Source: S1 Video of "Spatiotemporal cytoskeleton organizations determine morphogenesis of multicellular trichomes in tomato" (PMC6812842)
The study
Tomato trichomes are multicellular hairs that grow out from the leaf and stem epidermis. The authors film actin and microtubule markers in stably transformed tomato (cultivar Micro-Tom), and use mutants and drugs to ask how the cytoskeleton relates to trichome cell shape.

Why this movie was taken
It is part of the basic description of actin dynamics at successive trichome stages; this one covers initiation, when a trichome starts to form from an epidermal cell. The plant is otherwise wild type and expresses Lifeact-eGFP from the 35S promoter (green, labels actin filaments). It is a single-panel, live confocal movie. The caption gives 28 z-slices at 1 µm steps and 13 time points; the file has about 10 frames, and whether each is a projection is not stated. The printed clock runs from 0 to about 10 min 54 s. Scale bar 8 µm. No drug treatment is mentioned.

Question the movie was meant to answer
How are actin filaments arranged in different parts of a cell that is starting to form a trichome, and does anything in that arrangement or in the cell change over the recording?

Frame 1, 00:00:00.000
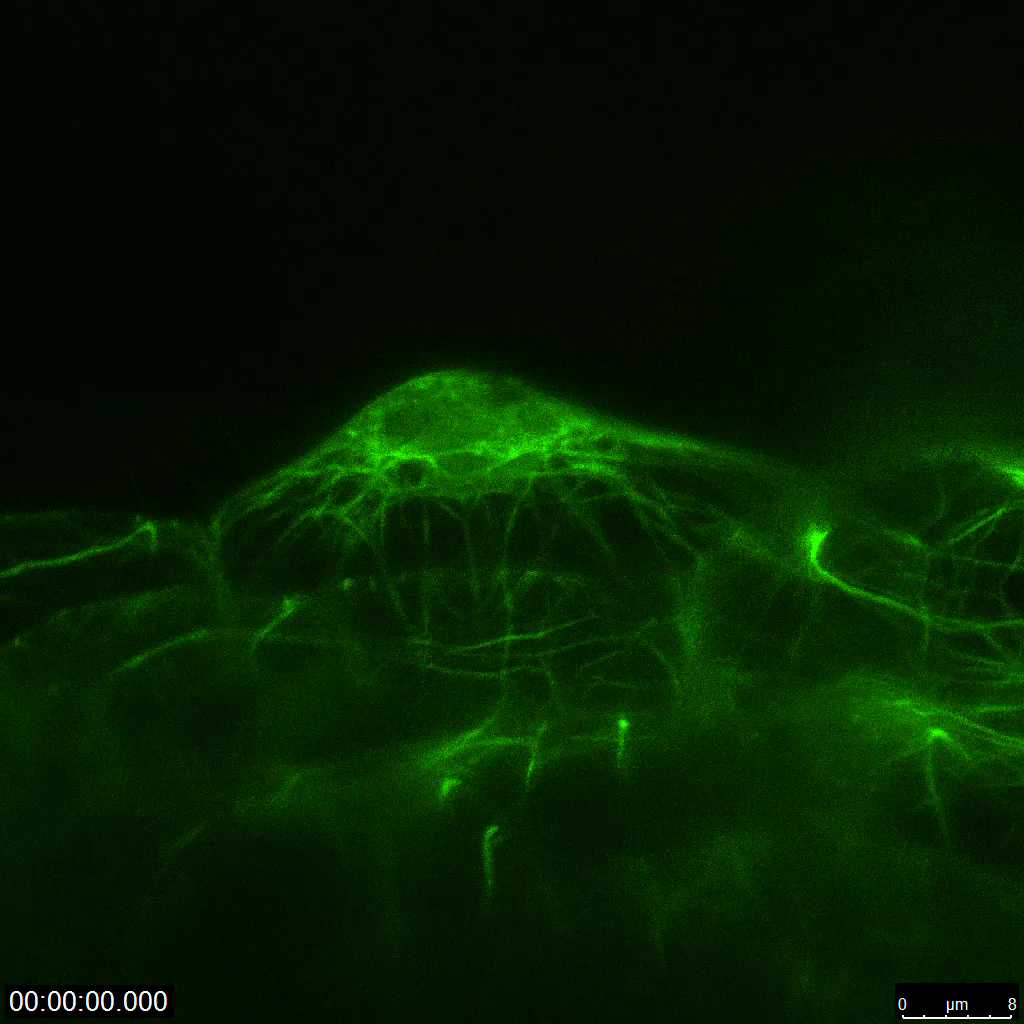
A single tomato epidermal cell is beginning to grow out of the leaf or stem surface, the first step toward a multicellular trichome. In plant cells, turgor drives expansion and the wall decides where it yields. Actin is known from other work to carry organelles and wall-bearing vesicles along bundles and to position the nucleus, while finer filaments often mark sites of active secretion. Lifeact-eGFP labels filaments here, with unbound probe adding a diffuse cytoplasmic haze. The recording asks whether actin differs between regions of this untreated cell, and whether it or the cell's shape changes within about 11 minutes.

The cell is already polarized: its outer face bulges roughly 10 µm above its neighbour, and cytoplasm fills the dome. Actin there forms a dense, fine meshwork around a smoother oval area, possibly the nucleus, and rings a small unlabelled body, perhaps an organelle or small vacuole. From beneath this cap, thin strands fan toward the flanks and base across a dark region that is probably vacuole; they may be transvacuolar strands or cortical cables. Deeper down, longer bundles run mostly crosswise. Neighbouring cells that are not bulging carry sparser, thicker cables. One frame cannot show whether the dome is still growing.

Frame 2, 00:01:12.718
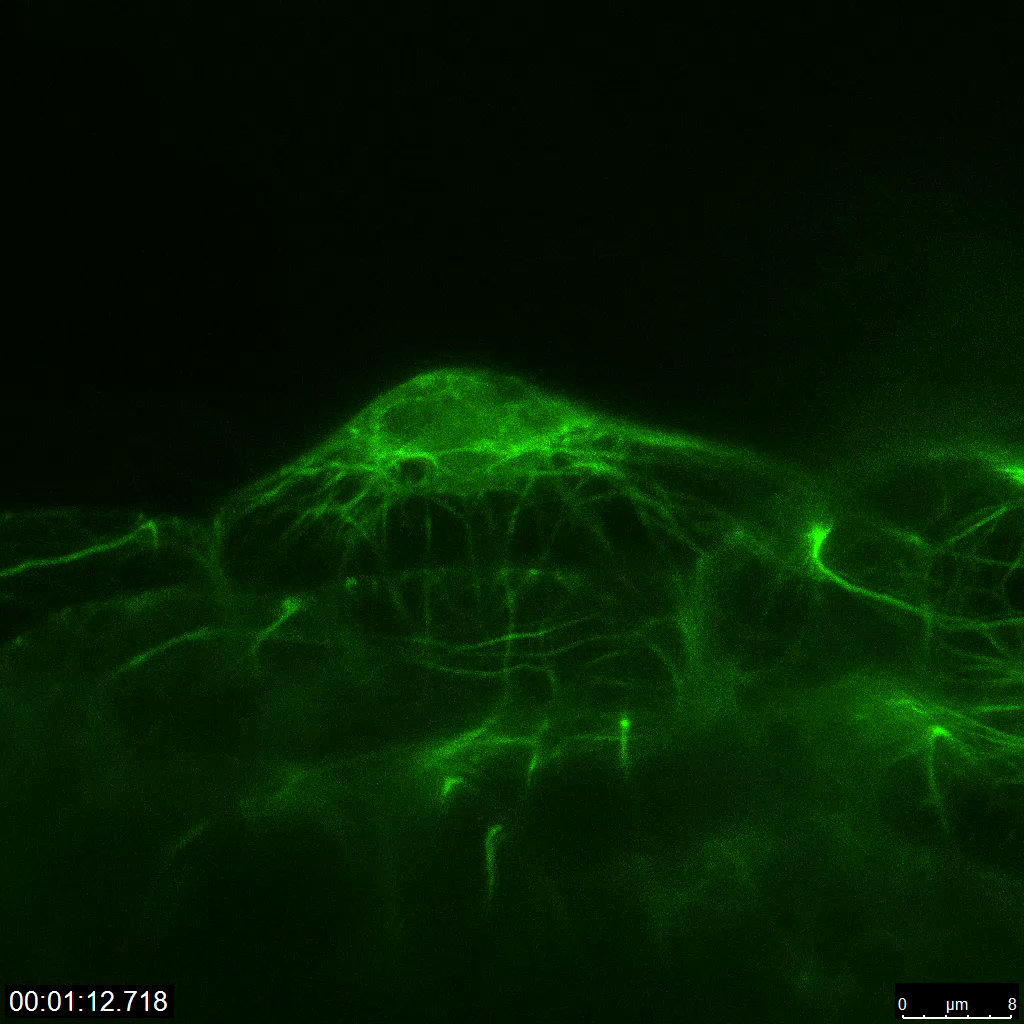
The bulging cell keeps its overall actin layout over these 73 seconds while adjusting individual strands. The meshwork in the dome still surrounds the smooth oval area, and the small unlabelled body remains in its actin ring. That body is therefore not being carried off by streaming and is probably held in place by the mesh.

Most strands running from the cap toward the base can be matched one to one. In other plant epidermal cells, single cortical filaments often last only tens of seconds, so these survivors are probably bundles, whose cross-linked filaments turn over more slowly. The remodelling is modest: one strand beneath the cap now bows more, one toward the flank is fainter, and a deep crosswise bundle forms a smoother, more continuous curve. Sliding, myosin pulling or slight movement in depth could each explain this.

The dome's outline has not measurably advanced, but slow wall expansion could easily escape detection over one minute.

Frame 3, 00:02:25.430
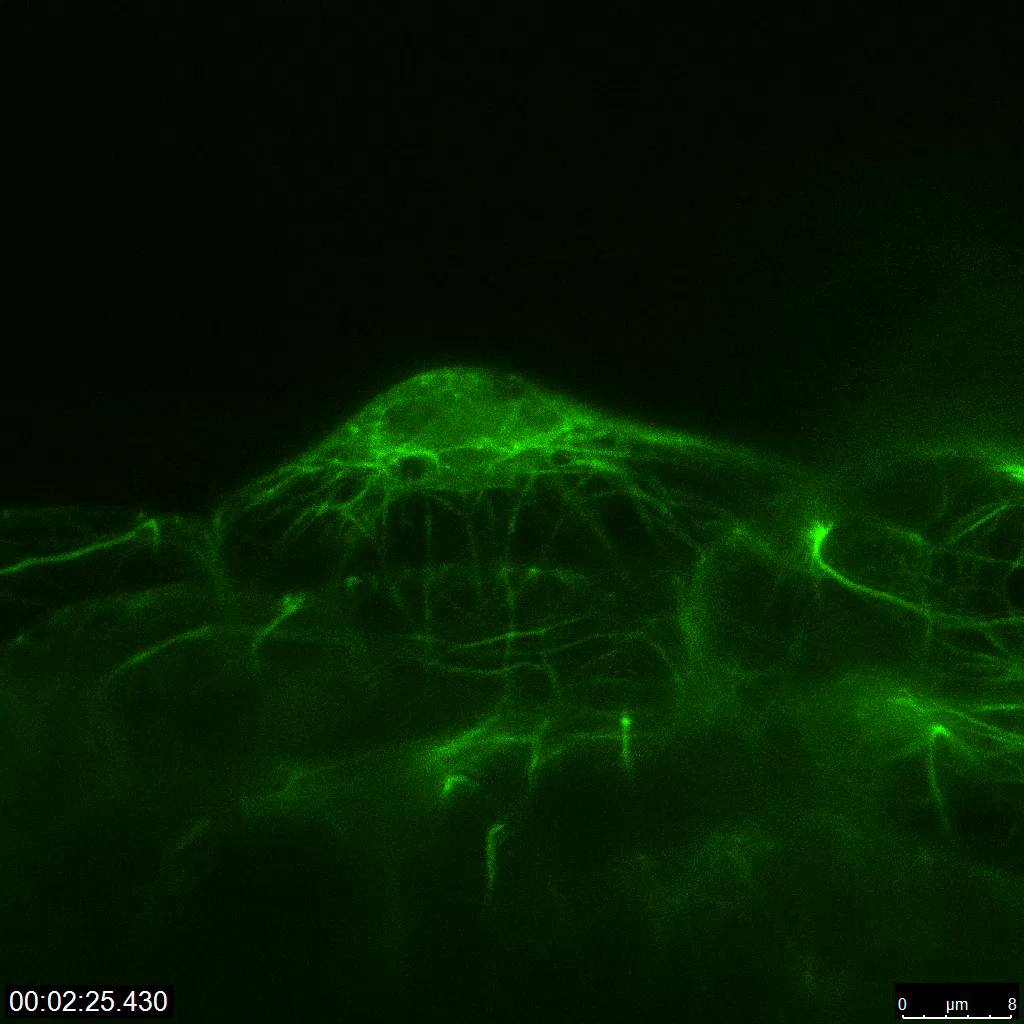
Over a second 73-second interval, the cell again keeps its actin architecture and remodels it only locally. The dome meshwork still encloses the smooth oval area, the small body still sits in its actin ring, and the main strands running toward the base remain in nearly the same places. Their survival for about two and a half minutes strengthens the bundle interpretation, although individual filaments within each bundle could still be turning over unseen.

The clearest change is deeper, toward one side wall, where a crosswise strand met the flank strand from the start but now runs into it as one smoother arch, while its extension beyond the contact is fainter. Bundles may be sliding or zippering together there, but a small depth shift could also change which strand stands out. A second small unlabelled body under the cap's opposite shoulder persists, and may likewise be an organelle nestled in the mesh.

The dome surface has moved outward by about a quarter of a micrometre since the start, but its neighbours have moved with it, so this actin polarity is being maintained without detectable outgrowth of the dome itself.

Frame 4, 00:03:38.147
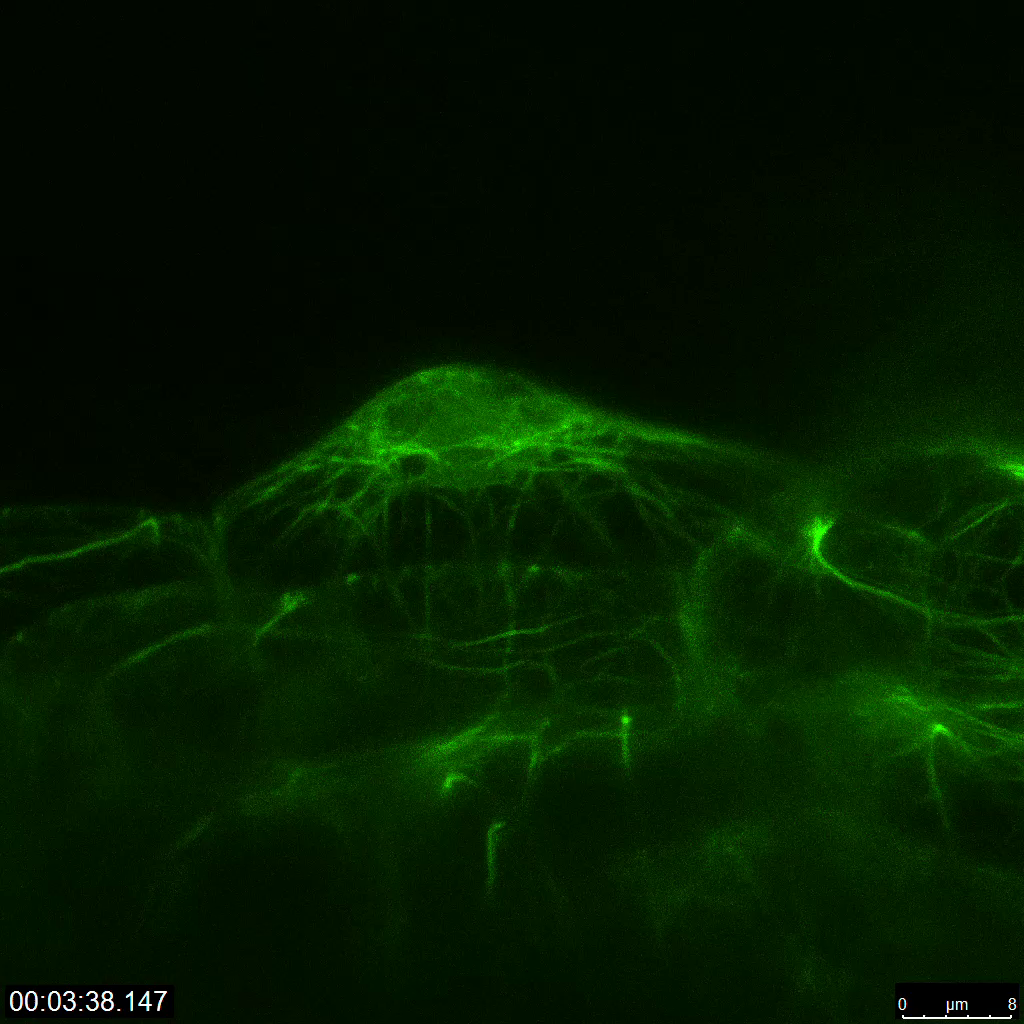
The bulging cell is holding its actin scaffold in place while small parts of it rearrange. The long strands from the cap to the base and the main crosswise bundles can still be matched after more than three and a half minutes, as expected of bundles under continuous local turnover.

The changes lie mostly along the underside of the cap. The ring around the small unlabelled body has opened slightly on its inner side, where the overlying bundle hooks down less, yet the body stays put, so a complete ring is apparently not needed to hold it. A few flank strands stand out more clearly and one thin strand beneath the cap bows more, perhaps through bundling or myosin-driven sliding, though slight refocusing could contribute.

The deep contact near the side wall persists, which makes a passing depth shift less likely but does not prove the bundles are linked. The dome still shows no measurable advance relative to its neighbours.

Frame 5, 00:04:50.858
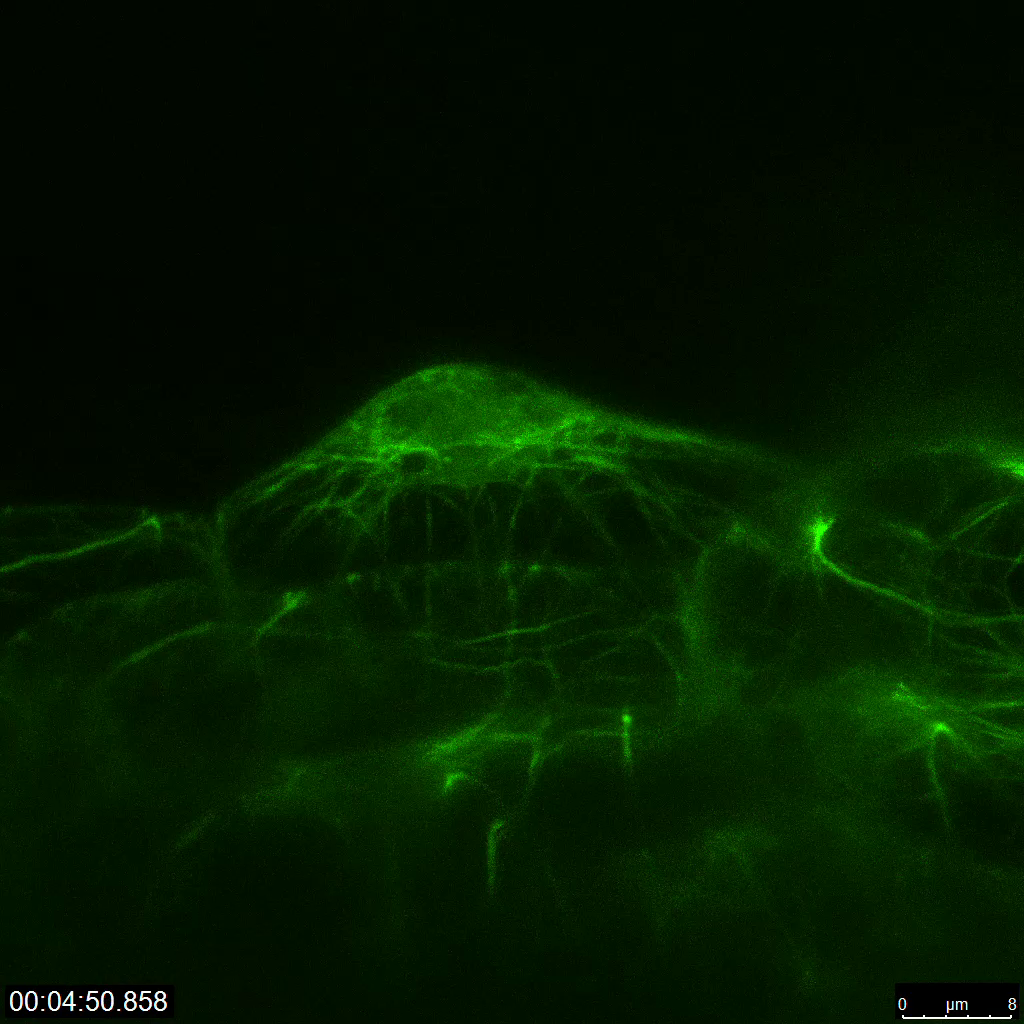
The bundles of the initiating cell have kept their layout almost unchanged for nearly five minutes, with fine mesh in the cap, strands toward the base and crosswise bundles deeper down. The small turnover that continues is concentrated beneath the cap. The thin strand that had been bowing is now fainter and less arched, with short strands more visible beside it. Individual filaments may be detaching, sliding or disassembling while thicker bundles persist, though slight refocusing could also exchange faint strands.

The cytoplasmic cap itself is changing slowly: since the start its underside has drawn outward by about a third of a micrometre relative to the dome surface, and the small unlabelled body has become shallower from below, its ring still open on the inner side. The vacuole is probably pressing outward or cytoplasm is leaving this zone. Farther along the opposite shoulder, actin outlines another small unlabelled space more clearly, either an organelle or just a gap in the mesh.

The dome surface has moved outward by about half a micrometre since the start, but neighbouring cells have moved at least as far, so this is shared drift or swelling. A further half micrometre of rise by the dome alone should be noticeable, so any outgrowth of its own is probably slower than roughly 6 µm per hour.

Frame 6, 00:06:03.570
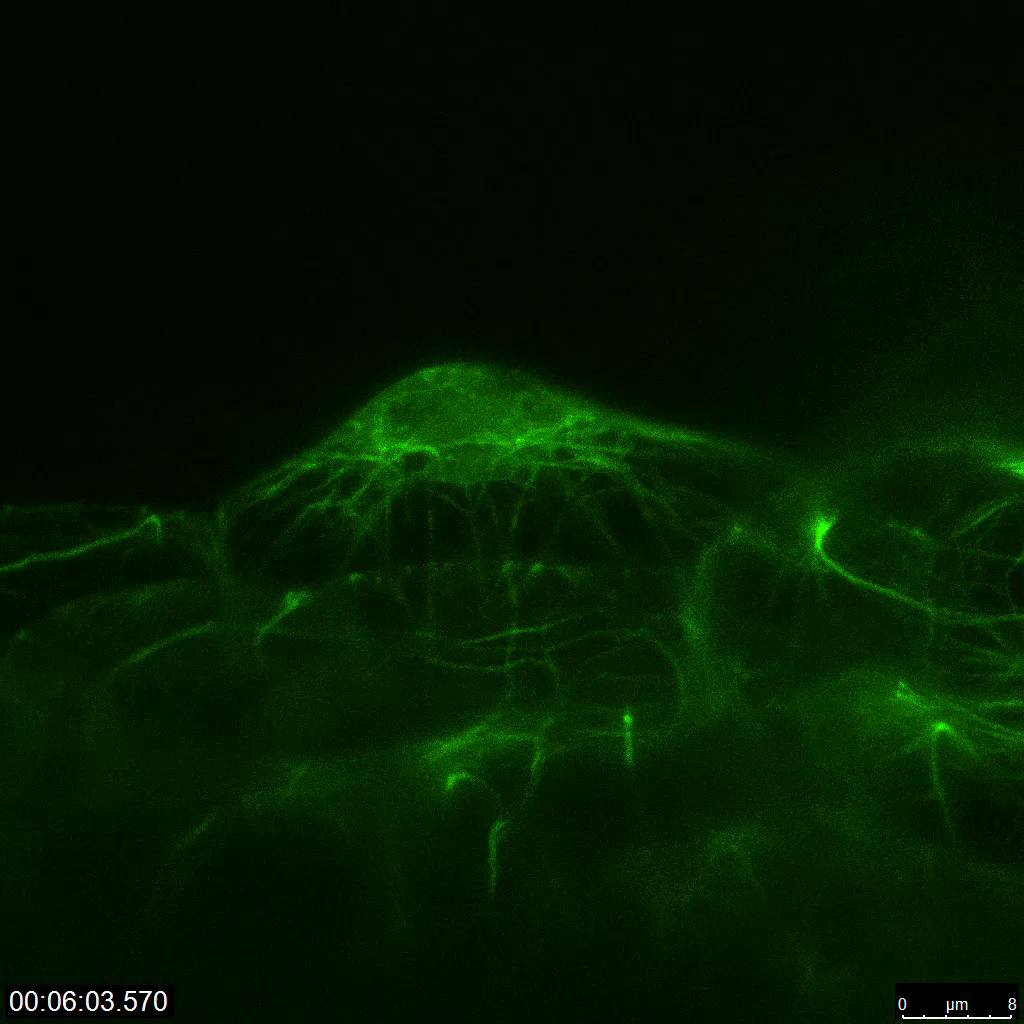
The initiating cell is still maintaining its polarized actin scaffold rather than rebuilding it: the cap mesh, basal strands and deep crosswise bundles all match across this interval. Above the small unlabelled body, the bundle hooks down slightly more on the inner side, so the bundle end probably flexes. The body's upper edge stays put relative to the dome, while the underside of the cap keeps creeping outward, now about 0.4 µm since the start.

On the opposite shoulder, the outer rim of the recently outlined space is weaker, but the space itself remains just as dark and in the same place. It is therefore a lasting structure, either an organelle or a stable gap, whose bordering filaments change. Near the side wall, the deep crosswise strand still runs smoothly into the flank strand, while its extension beyond the contact toward the wall is fainter. The two may be bundled there, but filament sliding or slight refocusing could change which strand stands out.

The dome still shows no measurable advance relative to its neighbours after six minutes, lowering the likely ceiling on its own outgrowth to about 5 µm per hour.

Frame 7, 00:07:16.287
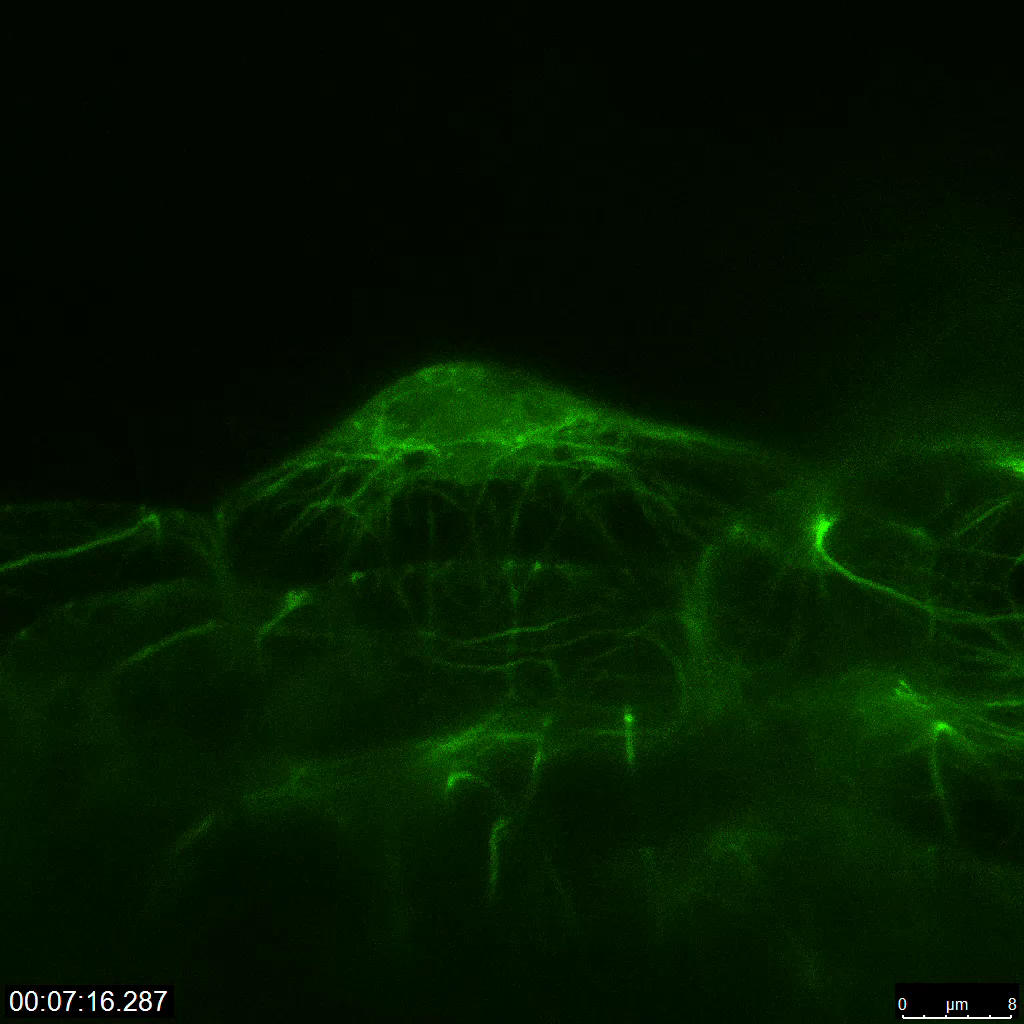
The initiating cell still holds its polarized actin scaffold after more than seven minutes, and only a few bundles change shape. The clearest change is deep in the cell, where the lower crosswise bundle again turns down in a smooth, rounded bend, after meeting the descending strand at a sharper angle over the previous two time points. The same rounded bend was present at 01:13 and 03:38, so this is a back-and-forth change rather than new zippering. Fluctuating tension or sliding fits, though two strands crossing at slightly different depths could also alternate in brightness. Near the side wall, the other deep strand runs straighter up to the flank strand, so they may simply cross there rather than join.

Under the cap, the bundle over the small unlabelled body hooks down less again, which suggests a flexible bundle end rather than progressive ring assembly. The cap's underside has now crept about 0.45 µm outward relative to the dome surface, so the cytoplasmic cap is slowly thinning from the vacuole side.

The dome has not measurably advanced relative to its neighbours, so its own outgrowth is probably below about 4 µm per hour, and this remodelling is proceeding without detectable change in outer shape.

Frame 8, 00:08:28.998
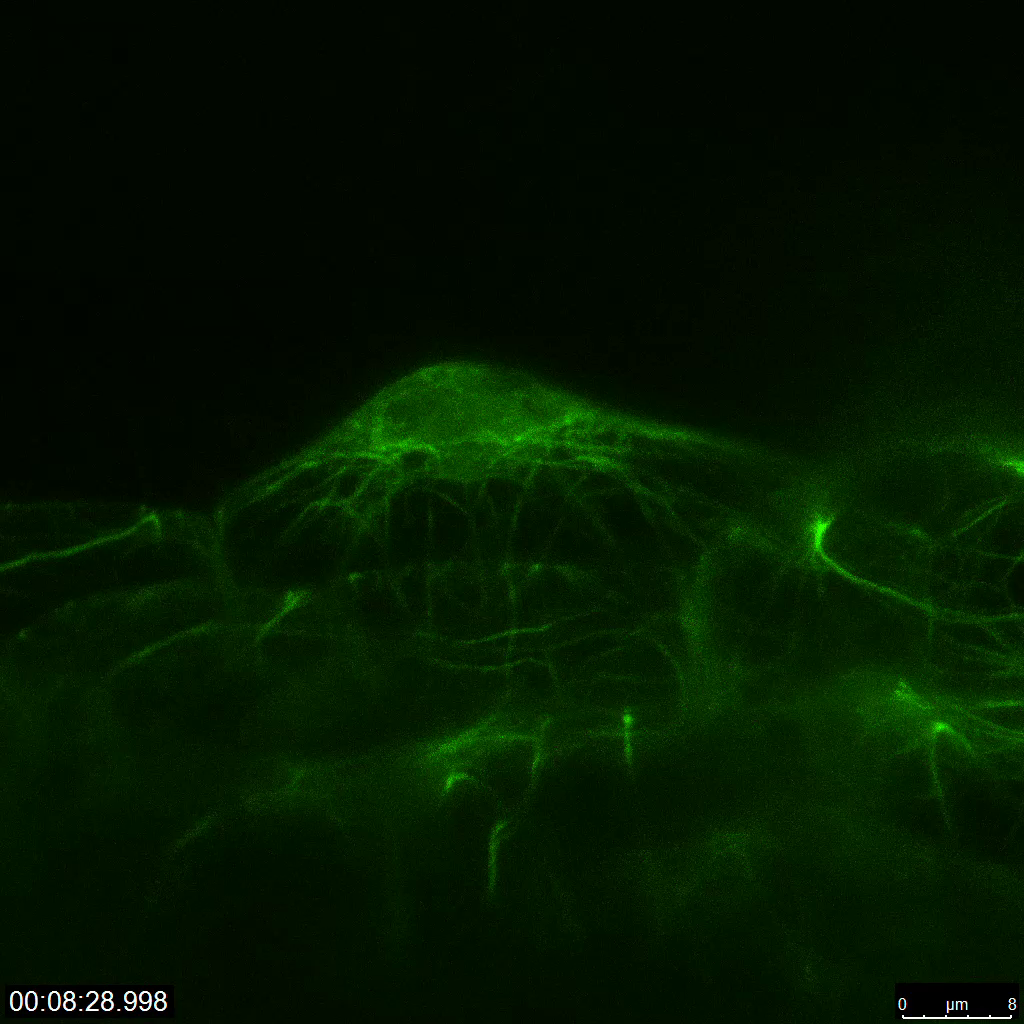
The initiating cell still keeps the same polarized actin scaffold at eight and a half minutes, and some of its local bends are reversing. Deep in the cell, the lower crosswise bundle has lost much of its rounded turn and again meets a faint descending strand at a sharper angle. Stable zippering should have persisted, so fluctuating tension, sliding or slight refocusing fits better. The bundle above it now fades abruptly toward the side wall, perhaps where filaments have splayed or left the focal plane. A cap-to-base strand crossing both is easier to follow.

Under the cap, the thin bowing strand is distinct again, so its earlier fading was not a lasting loss. The bundle also hooks further around the small unlabelled body, whose upper edge has not moved relative to the dome. Its lower edge has risen, leaving the body about a quarter shallower than at the start, as the cap's underside creeps outward (about 0.55 µm). Vacuole expansion from below or draining cytoplasm could explain both.

The dome shows no measurable advance relative to its neighbours, so its own outgrowth is probably below about 3.5 µm per hour. Actin rearranges within minutes, while any change in wall shape is much slower.

